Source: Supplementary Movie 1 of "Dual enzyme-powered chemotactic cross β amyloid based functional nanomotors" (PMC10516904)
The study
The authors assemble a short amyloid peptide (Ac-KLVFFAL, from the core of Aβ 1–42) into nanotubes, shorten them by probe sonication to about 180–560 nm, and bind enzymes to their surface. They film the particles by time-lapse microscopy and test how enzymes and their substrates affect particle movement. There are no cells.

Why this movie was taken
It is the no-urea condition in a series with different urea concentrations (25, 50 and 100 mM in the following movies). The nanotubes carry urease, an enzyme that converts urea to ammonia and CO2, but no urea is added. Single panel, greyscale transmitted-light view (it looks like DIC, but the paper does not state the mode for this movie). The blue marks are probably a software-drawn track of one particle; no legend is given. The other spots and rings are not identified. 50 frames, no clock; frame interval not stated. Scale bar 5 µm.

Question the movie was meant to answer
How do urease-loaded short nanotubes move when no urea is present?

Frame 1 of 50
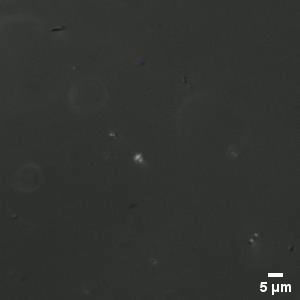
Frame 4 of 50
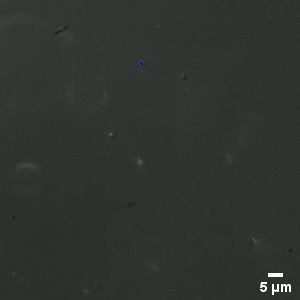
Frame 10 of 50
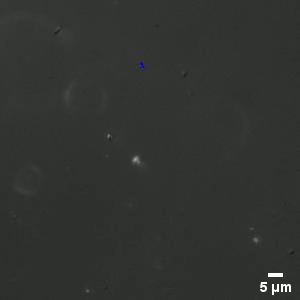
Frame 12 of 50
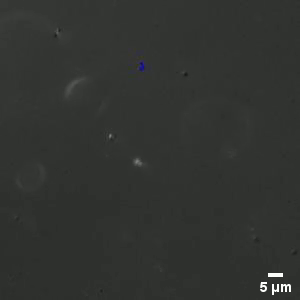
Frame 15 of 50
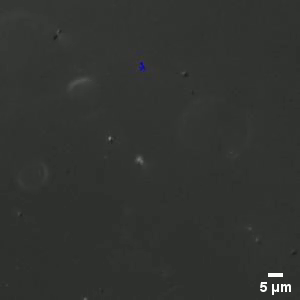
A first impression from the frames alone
Visible particles move no faster than the 5 µm rod, too slowly for single 180–560 nm tubes. The frames show spots, clump and rod taking similar steps; the earlier notes put each unmarked particle at about 0.2–0.3 µm² per frame. Slender-rod hydrodynamics predicts that a tube of a few hundred nm diffuses roughly 5–10 times faster than a rod of about 5 µm in the same water. The rod's own ratio of turning to translation looks roughly passive, so it can act as an internal clock. Inference: most visible particles are micrometre-scale bundles or aggregates, or are slowed by a wall or a thick medium, and are not single sonicated tubes. This bears on the series: the roughly tenfold larger motion noted for the 25 mM urea movie is near what single short tubes would give at this frame rate. A difference in particle size, and not only frame interval or enzyme turnover, could therefore mimic enhancement.

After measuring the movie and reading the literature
Urea-free spots move too slowly for single nanotubes
In the one film without fuel, the four spots that could be followed well jiggle about as slowly as a 5-µm rod beside them, which suggests clumps of roughly a micrometre rather than single nanotubes; but large objects also move several times faster in the 25 mM urea film, so particle size alone does not explain the faster motion there.

What cannot be tested here comes first: nobody measured particle size in solution, and these compressed films cannot supply it. The aggregate reading below is inference from motion.

The urea-free movie is meant to show short, enzyme-coated peptide nanotubes moving passively. Four of four well-tracked spots move 0.20-0.32 µm² per frame, and the 5 µm rod in the same field 0.30, with overlapping intervals. Three further spots gave larger values (0.39-1.73) but were faint and poorly tracked, so I do not count them. Steps are uncorrelated, which excludes shared drift. At the SI's 100 ms per frame, diffusion is 0.4-0.9 µm²/s. Theory gives 2.4-5.8 µm²/s for tubes of 0.18-0.56 µm. The spots are about 3-11 times too slow and behave like spheres 0.5-1.3 µm across.

The rod checks the medium and the clock. It turns about 9 degrees per frame from the median (rms 14), against 7-11 predicted for plain water. It is not a perfect check: it translates 1.4-2.7 times more than predicted, and four of five objects fall below linear growth at 2 s, so some confinement or noise is possible. Aggregates or bundles remain the simplest reading. The paper's confocal image of sonicated tubes shows clusters. Faint specks that I could not track may be the single tubes.

I found no clean repeat. In Movie 6 two spots are slow, but they still move 4-6 times more than one rod-like object there; in Movie 5 all five particles are slow, with other optics and no rod.

The first reader also suggested that smaller particles could mimic enhancement at 25 mM urea. This came out against: four of four untagged objects in Movie 2, including blobs and an elongated particle of 3-4 µm, move 2.0-2.7 µm² per frame with independent steps. Activity, local flow and a different recording interval remain open; my rotation test had too few pairs. In Movie 4, three of three untagged objects travel the same way, so bulk drift may add to the 100 mM motion.

The paper plots the 0 mM curve and calls it Brownian, exponent 0.97. I found no passage comparing it with the value expected for the tube size. The nearest paper I opened, PMC6744498, warns about tracking sub-300 nm motors and sparse tracks. What is left as new is the in-field rod comparison for this control. The observation stands for one movie; the cause is untested.

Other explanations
1. Single short tubes slowed by a wall, confinement or thick medium (about 0.2). For: MSDs flatten at 2 s in 4 of 5 objects; height above the glass is unknown. Against: the rod turns as expected in water and tips end-on (frames 24-31), and a thick medium would slow it too.
2. True interval shorter than 100 ms (about 0.05). For: no clock in the movie. Against: SI, Fig. 3c stamps and rod turning agree. The rod's excess translation points, if anything, to a longer interval.
3. Steps are mainly localisation noise (about 0.05). Against: MSD rises steadily to 0.5 s and offsets are under 0.1 µm² except for the clump, 0.26.
For the fast 25 mM movie: enzyme activity, a longer real interval, local flows, or smaller particles. Smaller particles fits badly since large objects are fast. A longer interval (about 0.7-0.8 s) would fit the steps; the elongated particle seems to keep its direction in frames 28-33, which argues against it, but only 1-3 orientation pairs passed the filter, so this test is inconclusive. Shared drift is unlikely in Movie 2 (lag-1 correlations -0.16 to 0.07). In Movie 4, 3 of 3 untagged objects shift the same way, about +15 to +20 µm in x and +4.5 to +15 µm in y, suggesting bulk drift. The cause is untested.

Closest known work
Nearest paper opened beyond the source: PMC6744498 (passages). It shows how few tracks weaken MSD conclusions on nanomotors and notes that tracking is degraded below 300 nm. Same: caution about optical tracking of nanomotors. Left as new: using a resolved rod in the same field as a check, and finding four control spots too slow for the stated tube size.
PMC10516904 (source, opened): same movies, 0 mM MSD and speed against length; no size check from passive diffusion found.
Not opened, abstract openings only: PMC6389903 and PMC9835976 (sizing by diffusion or holographic tracking), PMC6600421 (tracking plus scattering reveals aggregates, other material); PMC12910145 (single-particle tracking of urease DNA-origami nanorods).

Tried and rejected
Marked trajectory rebuilt from blue pixels: rejected, compression blurs it and only 19 of 49 frames had new blue pixels; its raw one-frame MSD, 1.9 µm², is inflated by jumps, so the authors' own tracked particle was not measured here. Three poorly tracked spots: excluded, values reported. Shared drift, duplicated frames, brightness change in the main movie: not found. Rotation test of the Movie 2 interval: inconclusive. Movie 6 long rod (1.5-1.6 µm² per frame, above its neighbours and above passive theory) was set aside because black-white contrast reversals shift its centroid; I did not correct for this. Movie 4 net shifts in a check used 0.333 instead of 0.323 µm/px, so they are about 3% high.

